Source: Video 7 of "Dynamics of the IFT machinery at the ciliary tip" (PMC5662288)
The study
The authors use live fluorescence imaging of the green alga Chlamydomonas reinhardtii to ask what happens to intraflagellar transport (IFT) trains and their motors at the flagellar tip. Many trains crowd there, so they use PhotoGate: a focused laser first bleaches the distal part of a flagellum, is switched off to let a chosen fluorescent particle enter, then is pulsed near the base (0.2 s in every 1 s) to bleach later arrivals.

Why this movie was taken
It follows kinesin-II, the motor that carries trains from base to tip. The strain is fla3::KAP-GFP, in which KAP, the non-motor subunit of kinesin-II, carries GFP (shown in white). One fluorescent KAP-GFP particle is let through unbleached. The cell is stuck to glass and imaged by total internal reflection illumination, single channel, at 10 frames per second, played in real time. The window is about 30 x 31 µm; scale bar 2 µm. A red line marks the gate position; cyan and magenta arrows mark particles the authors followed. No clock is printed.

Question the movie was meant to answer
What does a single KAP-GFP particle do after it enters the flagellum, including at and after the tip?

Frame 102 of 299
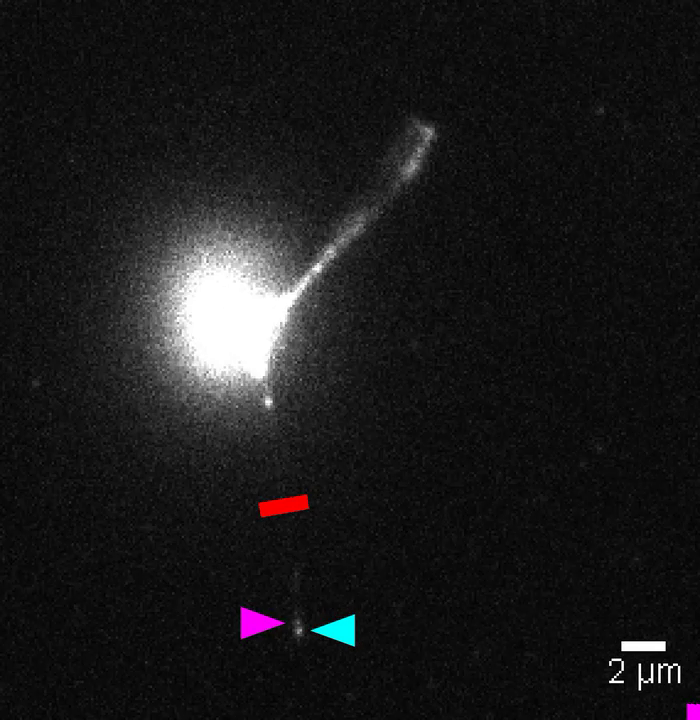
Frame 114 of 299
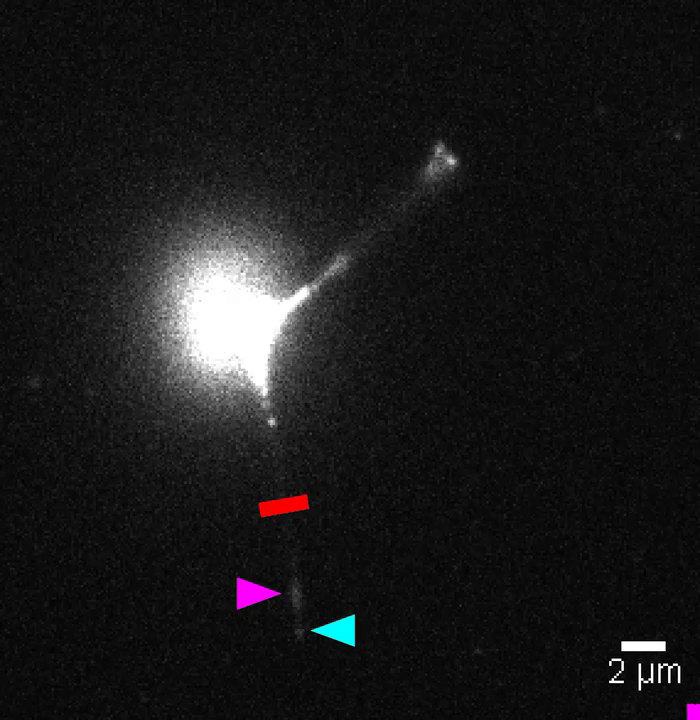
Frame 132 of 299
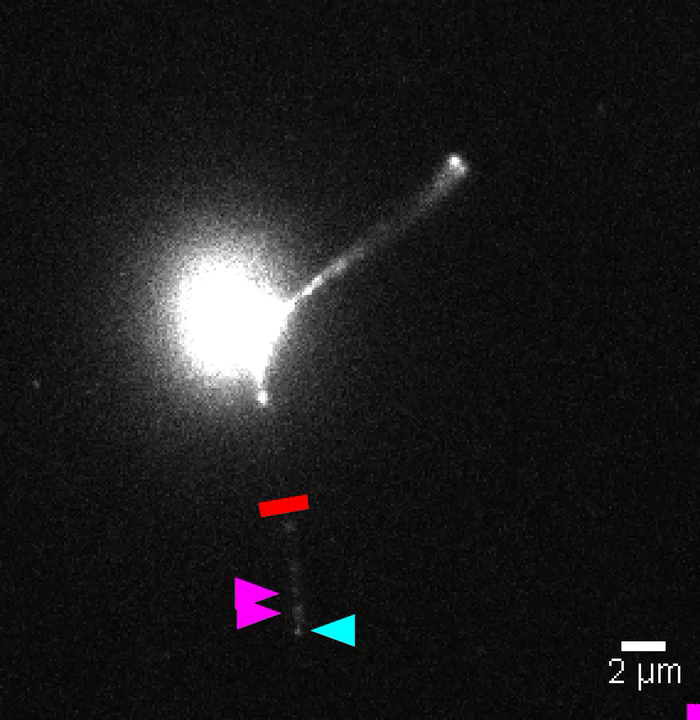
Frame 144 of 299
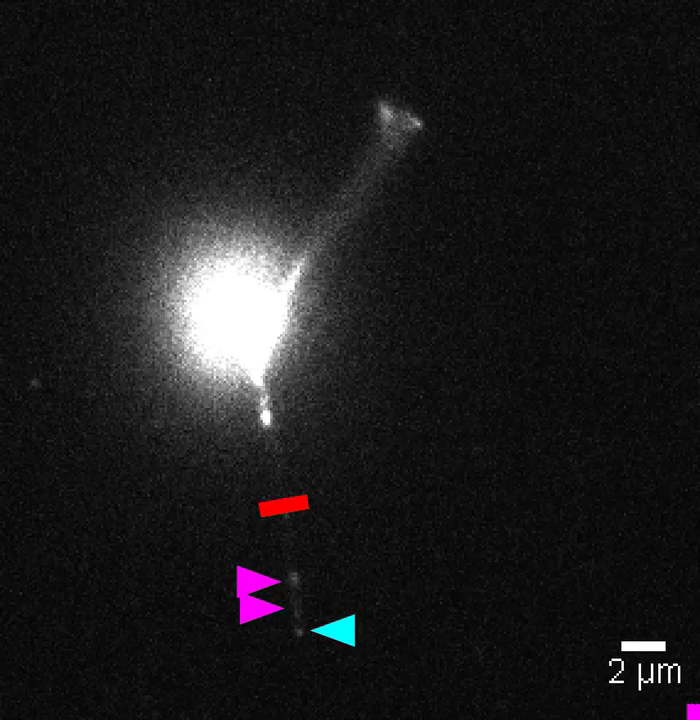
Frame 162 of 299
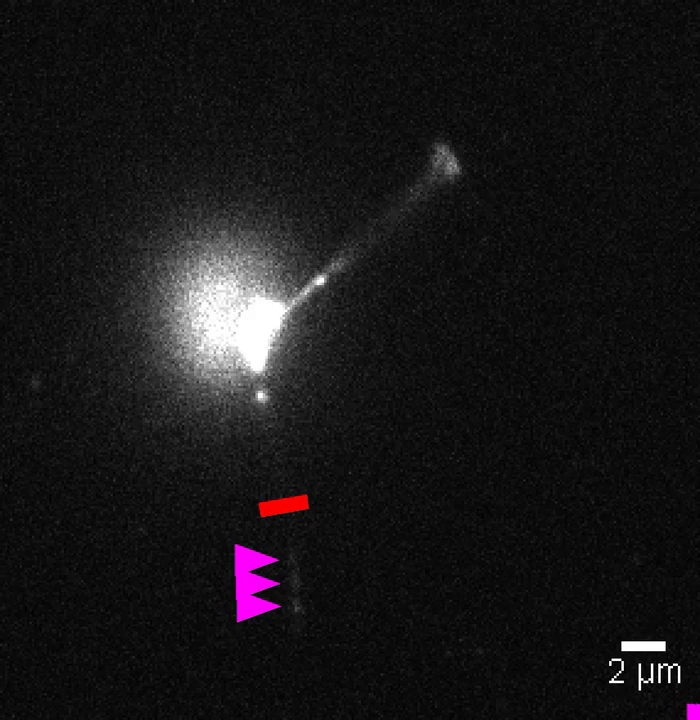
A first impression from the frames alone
One arriving kinesin-II particle breaks up at the tip and leaves in separate portions at different times. Seen: one compact KAP-GFP spot arrives by about frame 69. A second spot is marked beside it at frame 102. Most of the tip signal is gone by frame 114, but a weak tip spot lasts until about frame 153-162, by which time two to three dimmer groups lie along the shaft. Inference: the train carries several kinesin-II motors that are released independently (about 1.5 s dwell for most, about 3 s for the rest), not one unit that turns round with its train. Residual unbleached motor could inflate the number of groups.

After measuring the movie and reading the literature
A motor cluster leaves the tip in portions
In one recorded event, a cluster of transport motors reaches the tip of an algal flagellum and about half of its light leaves after 1.4 seconds and most of the rest after 3 seconds, as the source paper itself plots.

This is one event in one flagellum, and the source paper already plots it. The wider inference, that kinesin-II motors are released independently, was not tested here: it needs many flagella and a second channel on the train. The one count available speaks against it as a rule, because 89% of 95 KAP-GFP particles left the tip in a single step.

What is seen is clear. The particle reaches a nearly dark tip at about frame 68-71. Tip signal then falls at frame 112 to about half and at frame 160 to about a sixth (6967, 3206, 1057), giving dwells of about 1.4 and 3.0 s. Two steps fit far better than one. A third fitted step at frame 88 lies beside a gate pulse and is not interpreted.

Where the light goes is less clear. At the first drop the tip loses 3185 and the shaft gains 2980±930. Ambient bleaching is far too slow to explain this (about 31 s). But half of that gain sits in the stretch next to the gate, where a spot appears at frame 128. It may be a new entrant, although no bright particle was seen on the base side. Over both drops together, when that stretch is dim again, the tip loses 5322 and the shaft gains about 4480, so the bulk of the lost light does appear on the shaft. The second drop alone is about one GFP in size, by inference, and its shaft gain is 2 sigma at every window tried, so it could be bleaching.

The groups along the shaft cannot be read as fragments one by one, because the shaft held as much light as the particle before anything left.

Video 6, the same strain, shows a bulk departure at about frame 295, but its fit does not choose between one step and two closely spaced ones (frames 283 and 304). It shows a particle without a long-lasting remnant, not a strict one-step control.

In the paper, Figure 3-figure supplement 2 matches this movie and marks two departures. About 20 of 195 arrivals gave two particles, 95 arrivals gave 111 departures, and the model figure draws return as a cluster or individually. What is left is an intensity balance for one event and a wording point: the caption places the break-up during diffusion, whereas the pixels and its own stars place the first split at the tip.

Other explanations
(1) First drop is photobleaching: about 5%. It loses half the tip signal within about 0.2 s, ambient decay is about 31 s, and the shaft does not lose light.
(2) Second drop is one or two GFPs bleaching: about 30%. Size about one GFP, shaft gain 2 sigma.
(3) Lasting tip spot is another KAP-GFP captured there: about 15%. Resident shaft KAP existed; tip was 778 before arrival.
(4) Shaft groups include resident or gate-crossing motor: resident, certain (shaft baseline before release). Gate entrant for the spot at 128-149: undecided. For: it appears beside the gate after a pulse. Against: no bright particle was seen on the base side at frames 97-149 (values 500-2200, no rise).
(5) Height change in the evanescent field: can explain tip and shaft both dim at 65-74, but not tip falling while shaft rises.

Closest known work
PMC5662288 (opened; the source): plots the same event with two departure stars and counts the class. What is left as new is only an intensity balance for one event.
PMC7652414 (opened): models diffusive kinesin-II return, citing the source; the passages read do not describe staged release.
PMC5331336 and PMC11043347 (not opened, listed): C. elegans motors; titles and openings do not address KAP cluster break-up.

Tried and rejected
Single-GFP bleaching steps: not attempted; compressed, contrast-scaled frames scatter too much. Reading each shaft group as a fragment: rejected, resident signal. One-step and exponential tip loss: worse fits. Video 6 as a clean one-step control: weakened, since two steps fit as well (BIC 962 against 965). First attempts failed for memory, masking or missing-frame reasons (parts of 19 and 22) and were rerun.

